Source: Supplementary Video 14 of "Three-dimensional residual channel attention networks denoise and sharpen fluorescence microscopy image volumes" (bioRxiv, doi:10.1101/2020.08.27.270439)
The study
The authors adapt a neural network (RCAN) to image volumes and test it on fixed and live cells. For this movie the network was trained on expansion microscopy images of immunolabelled microtubules in fixed U2OS cells, then applied to another cell type, live.

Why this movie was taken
It is an additional example cell. A live human Jurkat T cell transiently expresses EMTB-3XGFP, which labels microtubule filaments (greyscale). In these experiments cells are placed on coverslips coated with activating anti-CD3 antibody, which mimics an antigen-presenting cell. Volumes were taken by instant structured illumination microscopy (iSIM) at 37 °C, slices 250 nm apart, one volume every 12.3 s; the clock runs from 0.0 to 873.3 s. Left: deconvolved iSIM (network input). Right: RCAN output from the same data. The caption calls these rotational maximum intensity projections, so the viewing angle may change during the movie; apparent turning need not be cell movement. Scale bar length is not stated for this movie.

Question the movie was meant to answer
How are the microtubules arranged in this cell, does the arrangement change over time, and how do the two versions of the images compare?

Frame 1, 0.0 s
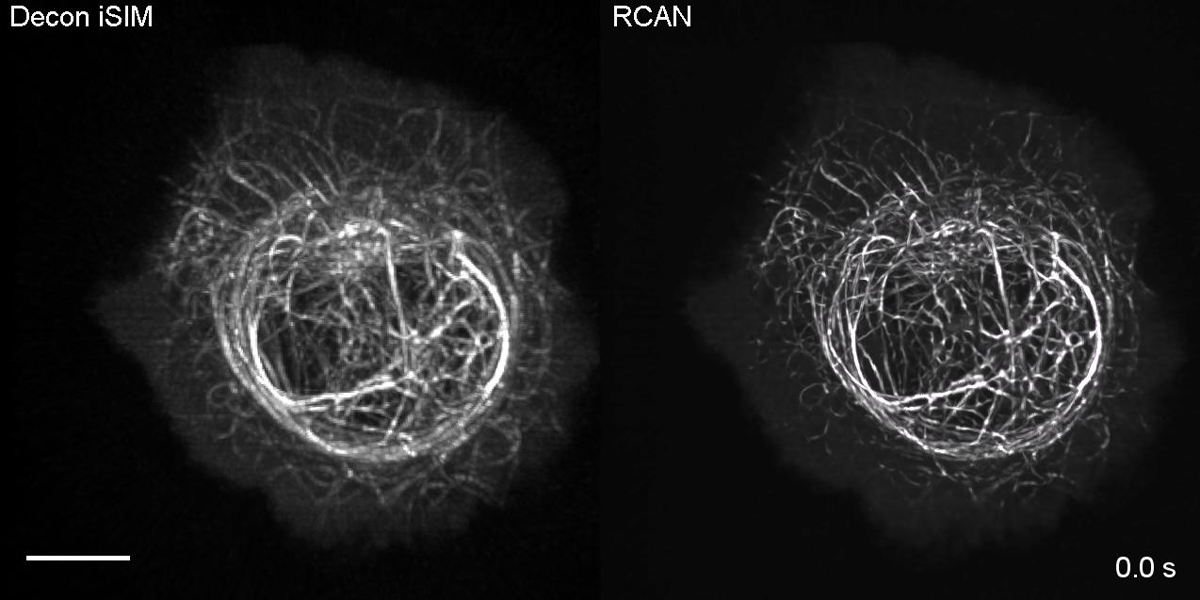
This Jurkat T cell has spread on anti-CD3, which engages its T cell receptors as an antigen-presenting cell would. In other work, such signalling drives actin-based spreading and dynein-dependent movement of the centrosome toward the contact, aligning microtubule tracks for directed secretion. EMTB-3XGFP binds along the microtubule lattice, and its unbound fraction probably fills the cytoplasm, faintly revealing a broad, scalloped lamella.

The cell is already well spread, so the earliest response has been missed. Most microtubules are bundled into a thick ring that probably follows the flank of the nucleus. Other filaments cross the darker interior, presumably over or under the nucleus, since the projection merges depths. Several bundles converge at a spot inside the ring, a candidate centrosome, though overlapping filaments could look the same and no centrosome marker is present. Outside the ring, sparser microtubules enter the lamella unevenly, many curved or looped, and most stop short of its edge. Actin flow may be bending and holding them back, but actin is unlabelled.

RCAN separates the ring into finer filaments, but some dim peripheral microtubules appear broken or missing, so gaps there need not be real ends. The time series will test whether the ring, the convergence and the peripheral microtubules persist or rearrange.

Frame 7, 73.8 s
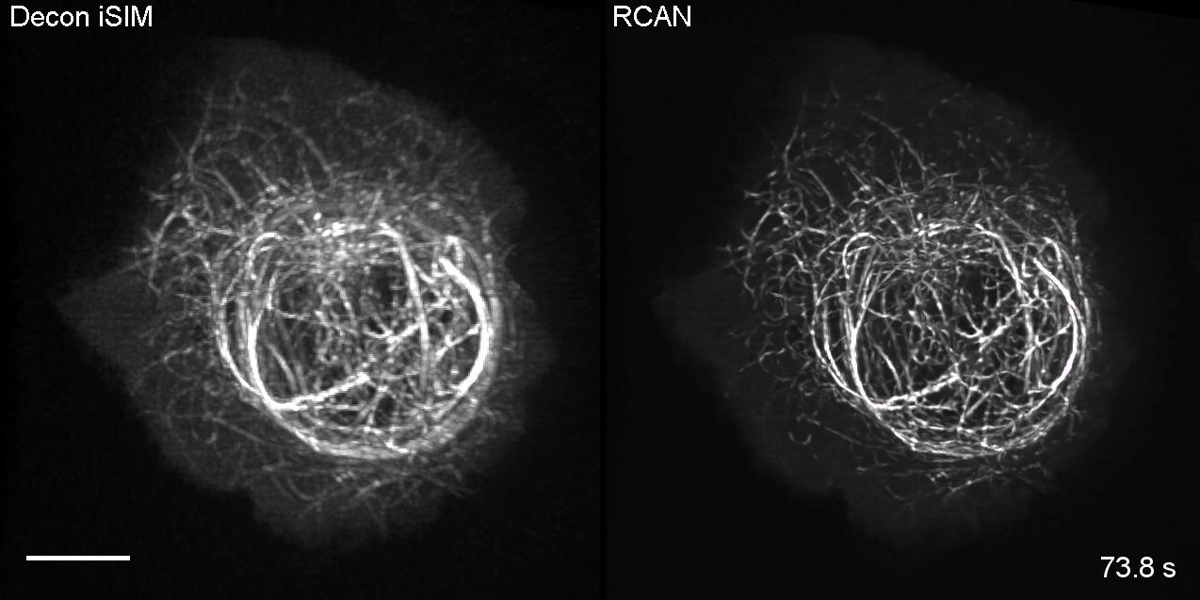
The T cell keeps its thick microtubule ring over these 74 s while its peripheral microtubules remodel. The bundled ring probably persists because crosslinked, nucleus-hugging filaments move little. Out in the lamella, the looped filaments on the lower right flank are lost, and longer, gently curved ones now lie in the upper-left lamella and along the lower margin. The changes come in two abrupt steps, at 36.9 and 73.8 s, with the same pattern held in between, so each imaged volume seems to be displayed several times while the view turns. Growth, shrinkage and bending by actin flow could all contribute between volumes, but rates cannot be read from this and individual ends cannot be followed.

Inside the ring, the long bundle that ran into the convergence slides off it toward one flank, while the convergence, the tip of the transverse bundle and the lamella shift the opposite way. Such opposed shifts fit a turning view of structures at different depths better than sliding filaments: the long bundle probably lies over the nucleus, the convergence nearer the contact. The earlier candidate centrosome was therefore partly overlap, although several shorter filaments still meet there. RCAN shows the same separation, but still fragments dim peripheral microtubules.

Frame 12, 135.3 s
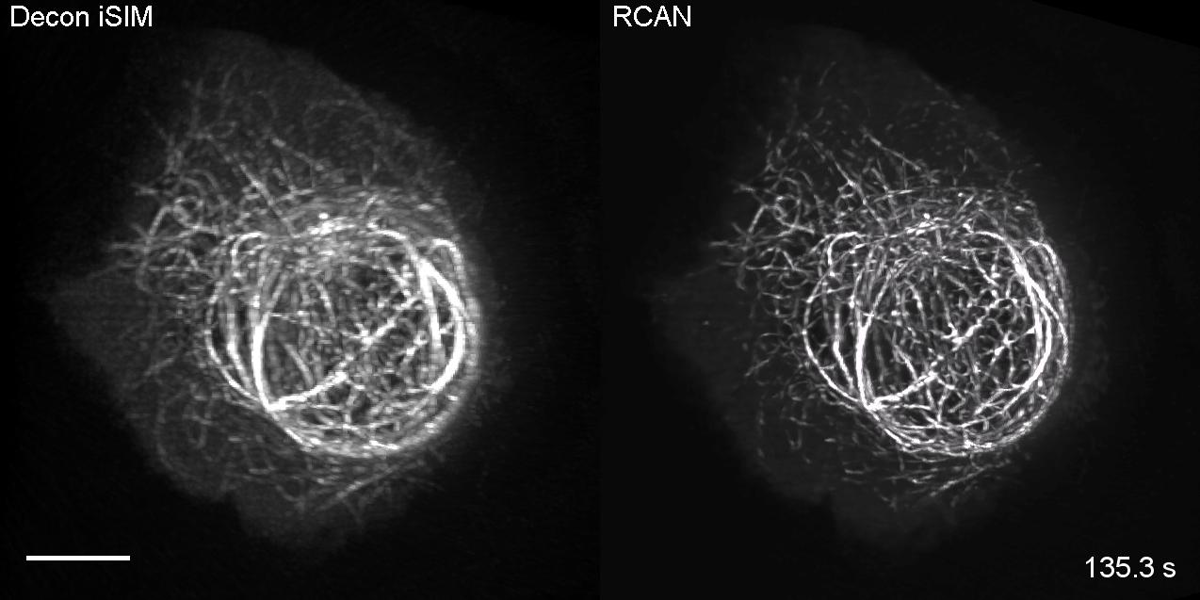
The T cell keeps its perinuclear microtubule cage and remodels mainly its lamellar microtubules. The view is still turning: strands on the ring's left flank spread apart, the long bundle closes on the right flank, and the lamella beyond it passes largely out of sight. The ring therefore looks like a deep basket of bundles stacked around the nucleus, and the lost lamella need not be retraction. The convergence and the transverse bundle's tip shift together, giving no sign of centrosome travel.

In the upper-left lamella, long arcs give way to hooked, looped filaments and a few straighter ones, and near the lower margin a pair of straight filaments becomes distinct, probably through buckling under actin flow combined with growth and shortening. This happens in one step between 98.4 and 110.7 s, with nearly unchanged patterns before and after, again 36.9 s after the previous step. Each volume is therefore apparently held for three displayed times. RCAN separates the basket's strands more clearly, but dim lamellar filaments remain broken.

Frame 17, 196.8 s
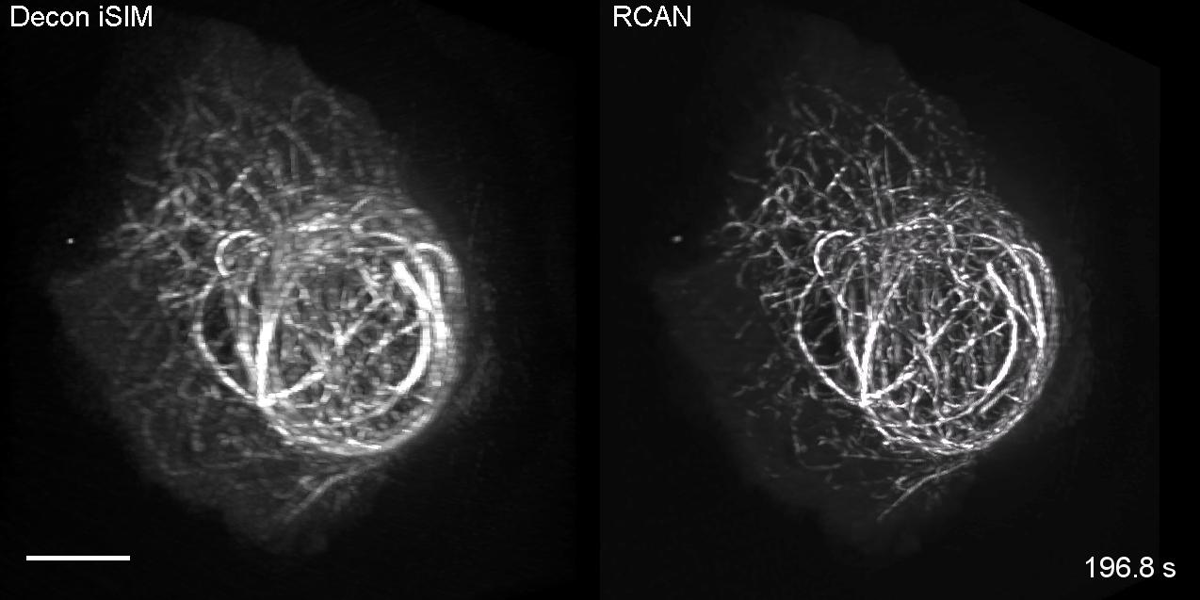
The T cell's perinuclear microtubule cage again outlasts its lamellar network. On the right flank, the long bundle merges with the ring, and a curved strand then stands apart inside it. This gradual crossing fits near and far walls of a basket passing each other as the view turns, rather than bundles sliding. The convergence drifts slowly together with the inner end of the transverse bundle, so there is still no evidence of centrosome travel.

In the upper-left lamella, the filaments are rearranged twice. At 147.6 s small loops and hooks and a long, gently curved filament replace the previous pattern; they hold almost unchanged until 172.2 s, and by 184.5 s differently bent filaments have taken their place, while a pair reaching the lower margin persists. Both steps fall 36.9 s apart, as expected if each volume is held for three displayed times. Growth, shortening and buckling by actin flow probably contribute between volumes, but rates cannot be inferred. RCAN resolves the crossing strands better, yet leaves lamellar filaments beaded and broken.

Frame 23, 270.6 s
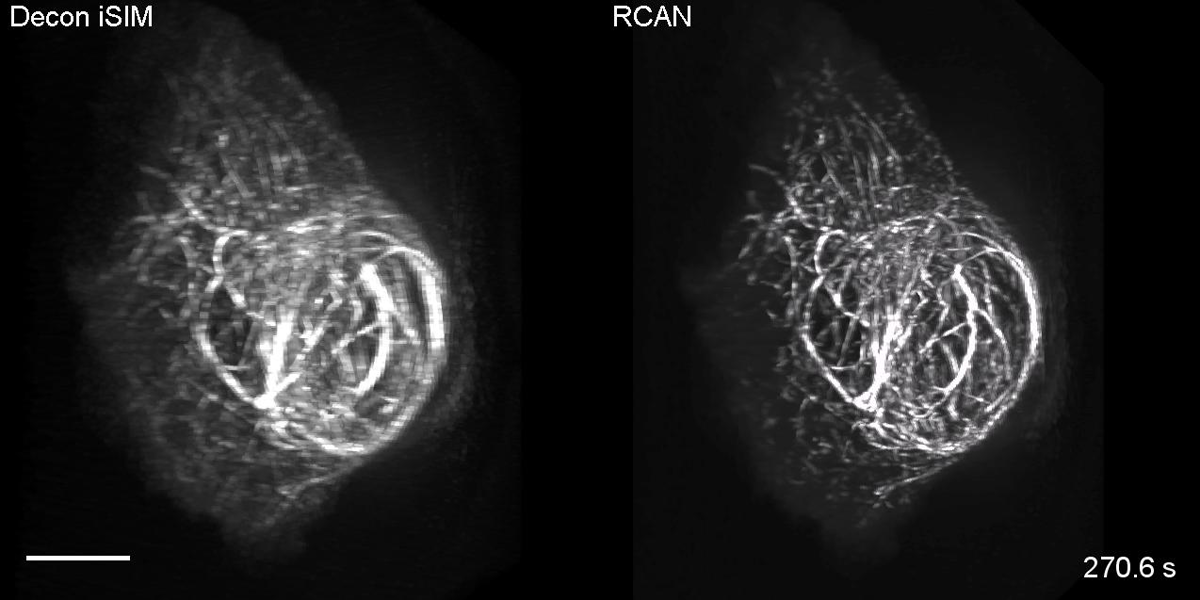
The T cell keeps its perinuclear microtubule cage while its lamellar network is rearranged. On the right flank, the curved inner strand steadily separates from the outer bundle, leaving a wide gap, while the whole cell narrows in projection, as expected for a deep basket seen increasingly obliquely. The bundle junction on the lower-left flank persists. The steep bundle rising from it becomes broader and more irregular between 246.0 and 258.3 s, perhaps through local bending or newly overlapping filaments.

In the upper lamella, hooked microtubules give way in two steps, at 221.4 and 258.3 s, to straighter filaments running more nearly parallel toward the tip. Regrowth along actin flow could align them, but foreshortening would exaggerate this. The pair near the lower margin lasts until 246.0 s, then becomes fainter and fragmented, compatible with shortening or moving apart.

These steps keep the 36.9 s spacing, so each still compares two volumes rather than showing the change in progress. RCAN separates the cage strands but breaks up lamellar ones.

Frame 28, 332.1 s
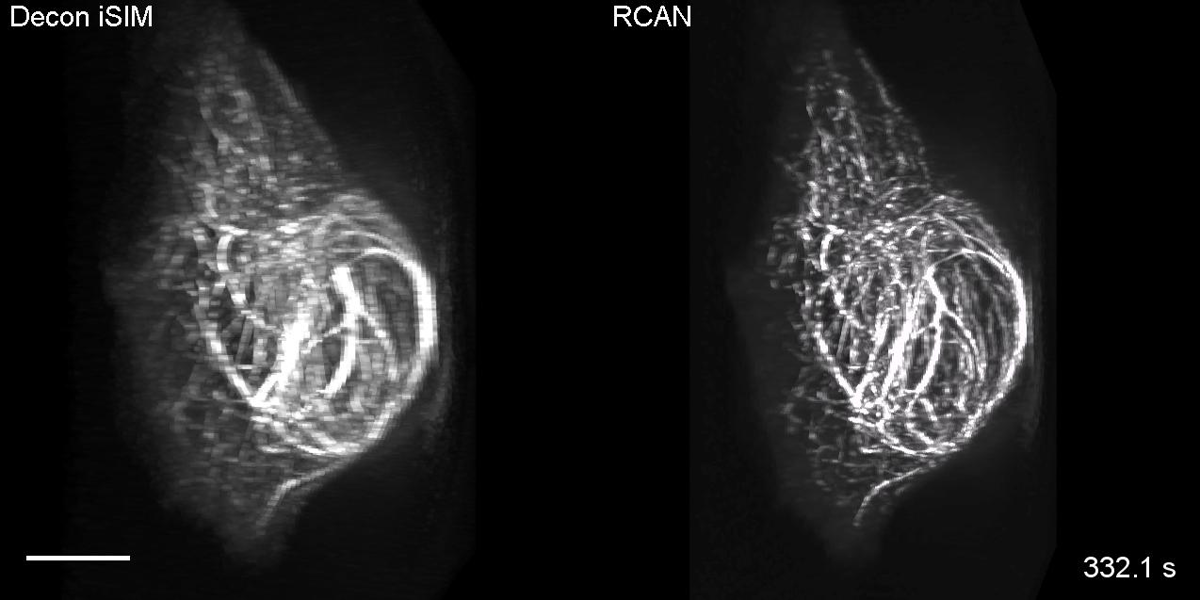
The T cell keeps its perinuclear microtubule cage, while its lamellar filaments rearrange again. The curved inner strand keeps its shape and its fork as it drifts away from the right-flank bundle, consistent with the turning view. From 295.2 s the steep bundle parts at its base, and by 332.1 s RCAN shows at least two strands where the input remains largely merged. Its earlier broadening may therefore reflect overlapping filaments coming apart in projection, though real unbundling is possible.

In the upper lamella, the near-parallel filaments give way to loops by 295.2 s, so that alignment was not lasting. At 332.1 s a bright, curved bundle replaces the faint lower-margin pair and a filament lines the upper margin. Growth or bundling could explain both, but so could oblique overlap, which with coarser axial resolution probably also adds beading.

Both steps fit the three-time hold inferred earlier. Centrosome travel remains unresolved.

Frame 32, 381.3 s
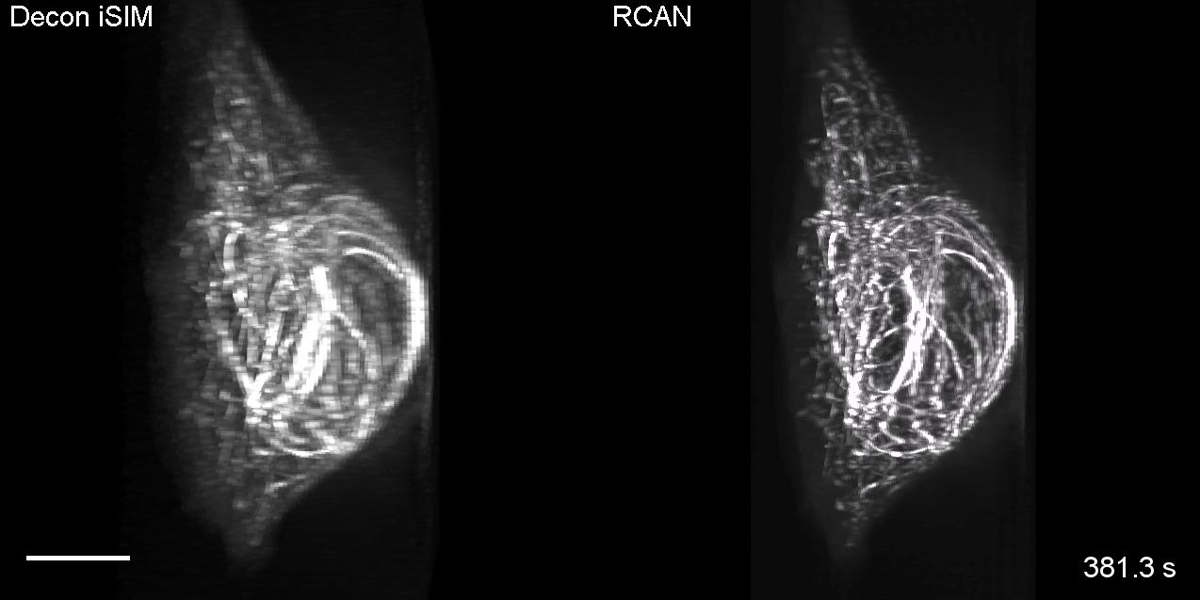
The T cell increasingly shows its side profile: a flattened lamella facing the presumed contact, with the microtubule cage filling the dome of the cell body. The thick right-flank bundle outlines this dome, so it probably arches over the nucleus, well away from the contact.

The brighter part of the steep bundle keeps drifting from the lower-left junction and closes on the curved inner strand until the two overlap, while a thinner strand still reaches the junction. This gradual crossing strengthens the overlap explanation for the earlier broadening and weakens the case for real unbundling. The junction lies toward the lamella, but without a marker it cannot be called the centrosome.

The lower-margin bundle persists to 356.7 s, then abruptly becomes short fragments at 369.0 s, as upper-lamella filaments also change. This again fits the three-time hold and suggests shortening, bending or dispersal between volumes. RCAN resolves the overlapping cage bundles as crossing strands where the input merges them.

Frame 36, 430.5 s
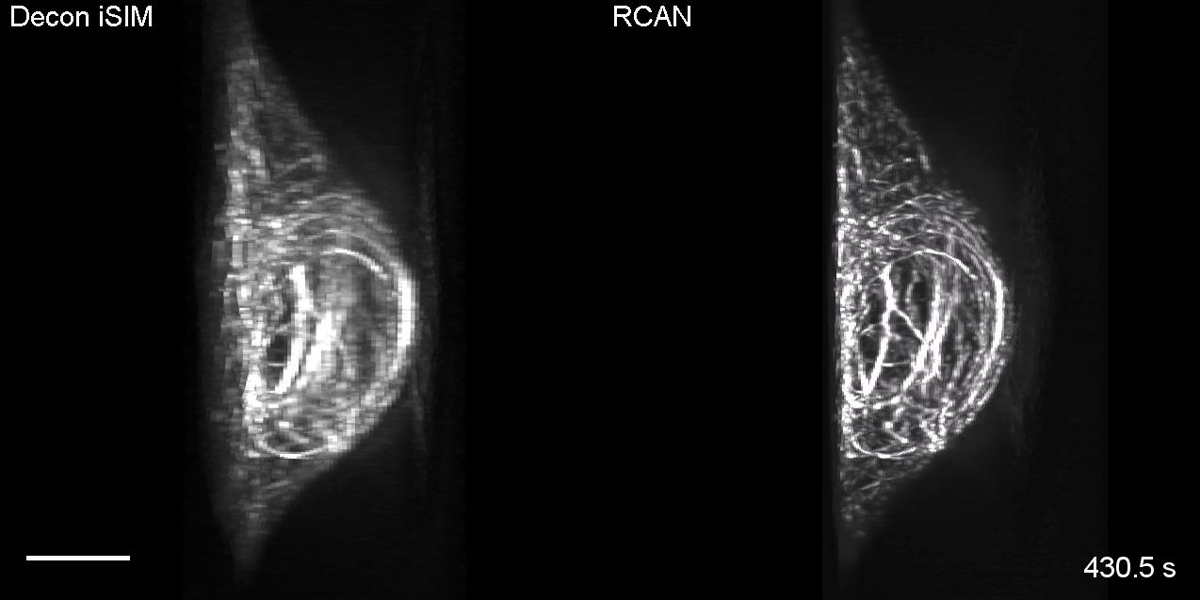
The T cell now appears almost edge-on as a dome on a flat base, with its lamellar microtubules compressed into a thin layer along the presumed contact. This shows how the array divides: a shallow sheet at the contact, and a cage of bundles arching through the cell body around a dimmer interior, probably the nucleus.

The forked inner strand passes the steep bundle and separates from it, leaving a clear gap while each keeps its form. This confirms that they lie at different depths, making overlap the better explanation for the earlier broadening. The lower-left junction fades into the contact layer, so it probably lies close to the contact, but this does not demonstrate centrosome movement.

A thin strand joins the arc beneath the dome's crest to the top of the forked strand. It was already visible from 258.3 to about 344 s, was hard to see among overlapping bundles, and is distinct again from 405.9 s. A link that survives so much turning is more likely a real continuation of one bundle than overlap, and it shows the cage keeping its connections rather than growing a new one. Upper-lamella filaments do change at 405.9 s, on the three-time schedule. RCAN resolves the fork and this thin link much more clearly than the input.

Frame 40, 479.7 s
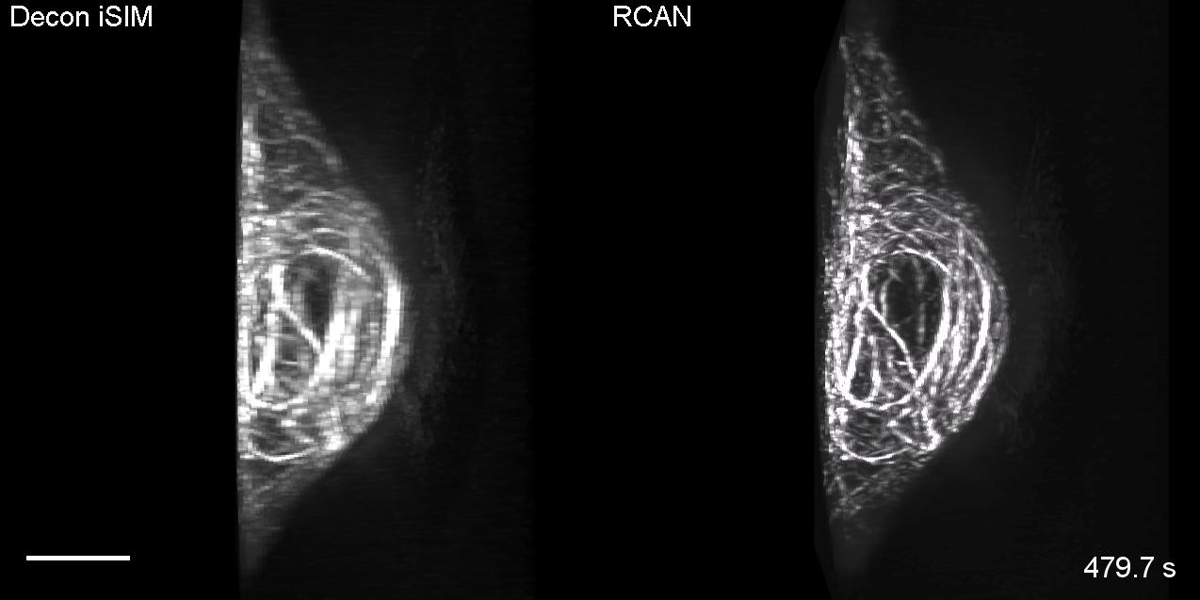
The T cell's perinuclear cage now looks like a set of hoops around a dark interior, probably the nucleus, as the view passes edge-on. The forked strand and steep bundle move farther apart, yet the fork's diagonal arm lengthens in projection and still ends on the steep bundle. Chance overlap would probably have drifted off, so this arm may bridge different sides of the cage. The arc linked to the forked strand also persists, making a lasting connection more plausible.

In the upper lamella, the pattern changes at 442.8 s, when a long arc appears with a second, shorter arc beneath it. At the next volume, at 479.7 s, the long arc remains and only the shorter one is clearly lost, so this step is much smaller than most. Some lamellar filaments therefore outlast a volume, particularly those arching above the contact sheet. Growth and buckling fit the first change, but rates remain unknown. The sharp base probably coincides with the imaged volume's edge, so its flatness is not purely the cell's. RCAN traces the hoops as finer, more continuous strands, while its lamellar filaments remain beaded.

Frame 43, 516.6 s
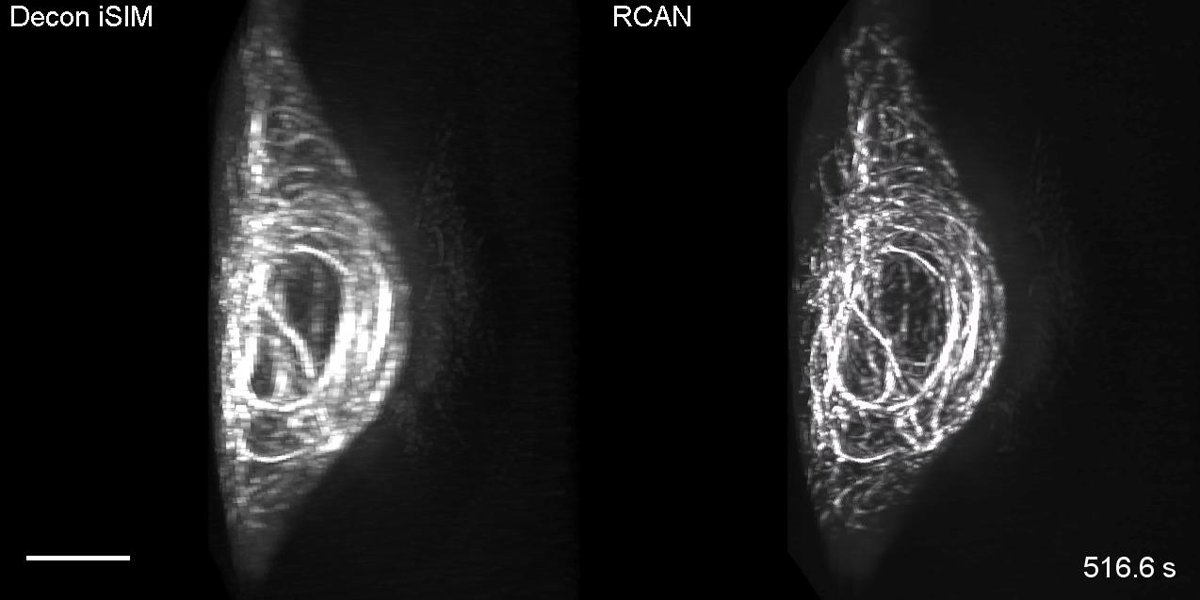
The T cell's view has now passed edge-on, so the microtubule layer at the presumed contact begins to open out from beneath, while the hoops of the cage keep their form around the dark, probably nuclear, interior. The thick limb of the forked strand moves into this contact layer in projection, as the turning view predicts, so it need not have moved toward the contact.

The diagonal arm stays attached to the fork, but its far end slips off the steep bundle and by 516.6 s stops just short of it. This drift weakens my previous suggestion that the arm bridges to that bundle; overlap now looks likelier. The link from the fork to the arc under the crest is harder to see as the contact layer crowds behind it.

In the upper lamella, the long arc survives the new volume at 516.6 s, now more kinked, while tighter loops appear above it. A looped filament also stands out beside the cage's upper-left flank, and curled filaments appear in the lower lamella. Buckling by actin flow and growth could produce these between volumes, and the turning view also exposes more of the sheet; the step again falls on the three-time schedule.

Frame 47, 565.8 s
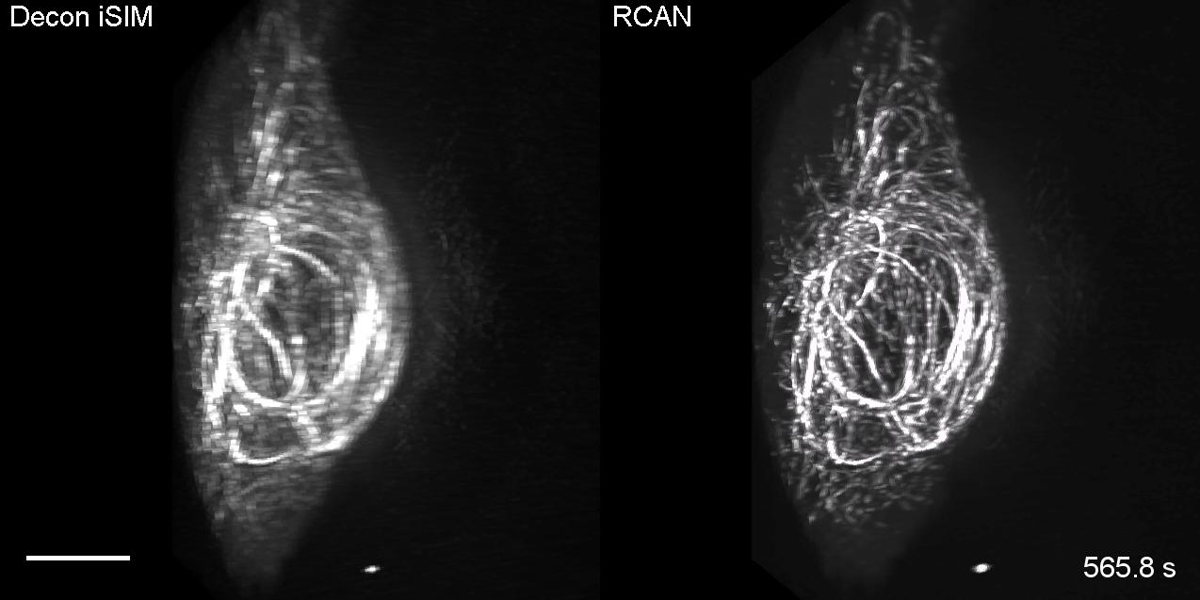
The T cell retains its perinuclear cage while the turning view opens the microtubule sheet at the presumed contact, revealing more short filaments outside the hoops. The thick bundles on the dome side converge in projection. A short upright strand, first on one side of the diagonal arm's tip, crosses it and emerges on the other. Such gradual crossing fits cage walls at different depths, and the arm's tip still appears free, further weakening the bridge idea.

At 553.5 s, 36.9 s after the last step, the lamellar network changes again: most of the tight loops in the upper lamella give way to longer, splayed filaments, though one broad hook remains, and beside the cage's upper-left flank a straight filament stands where a loop was. Growth or straightening of buckled filaments could explain this, as could the newly exposed underside. A thin diagonal filament also becomes faintly visible across the probably nuclear interior. The short bundle meeting the crest of the ring was already there and now looks more hooked. A bright spot above the upright strand could be overlap or a filament seen end-on; without a marker, it does not locate the centrosome. RCAN separates the dome bundles into strands, but leaves contact-layer filaments fragmented.

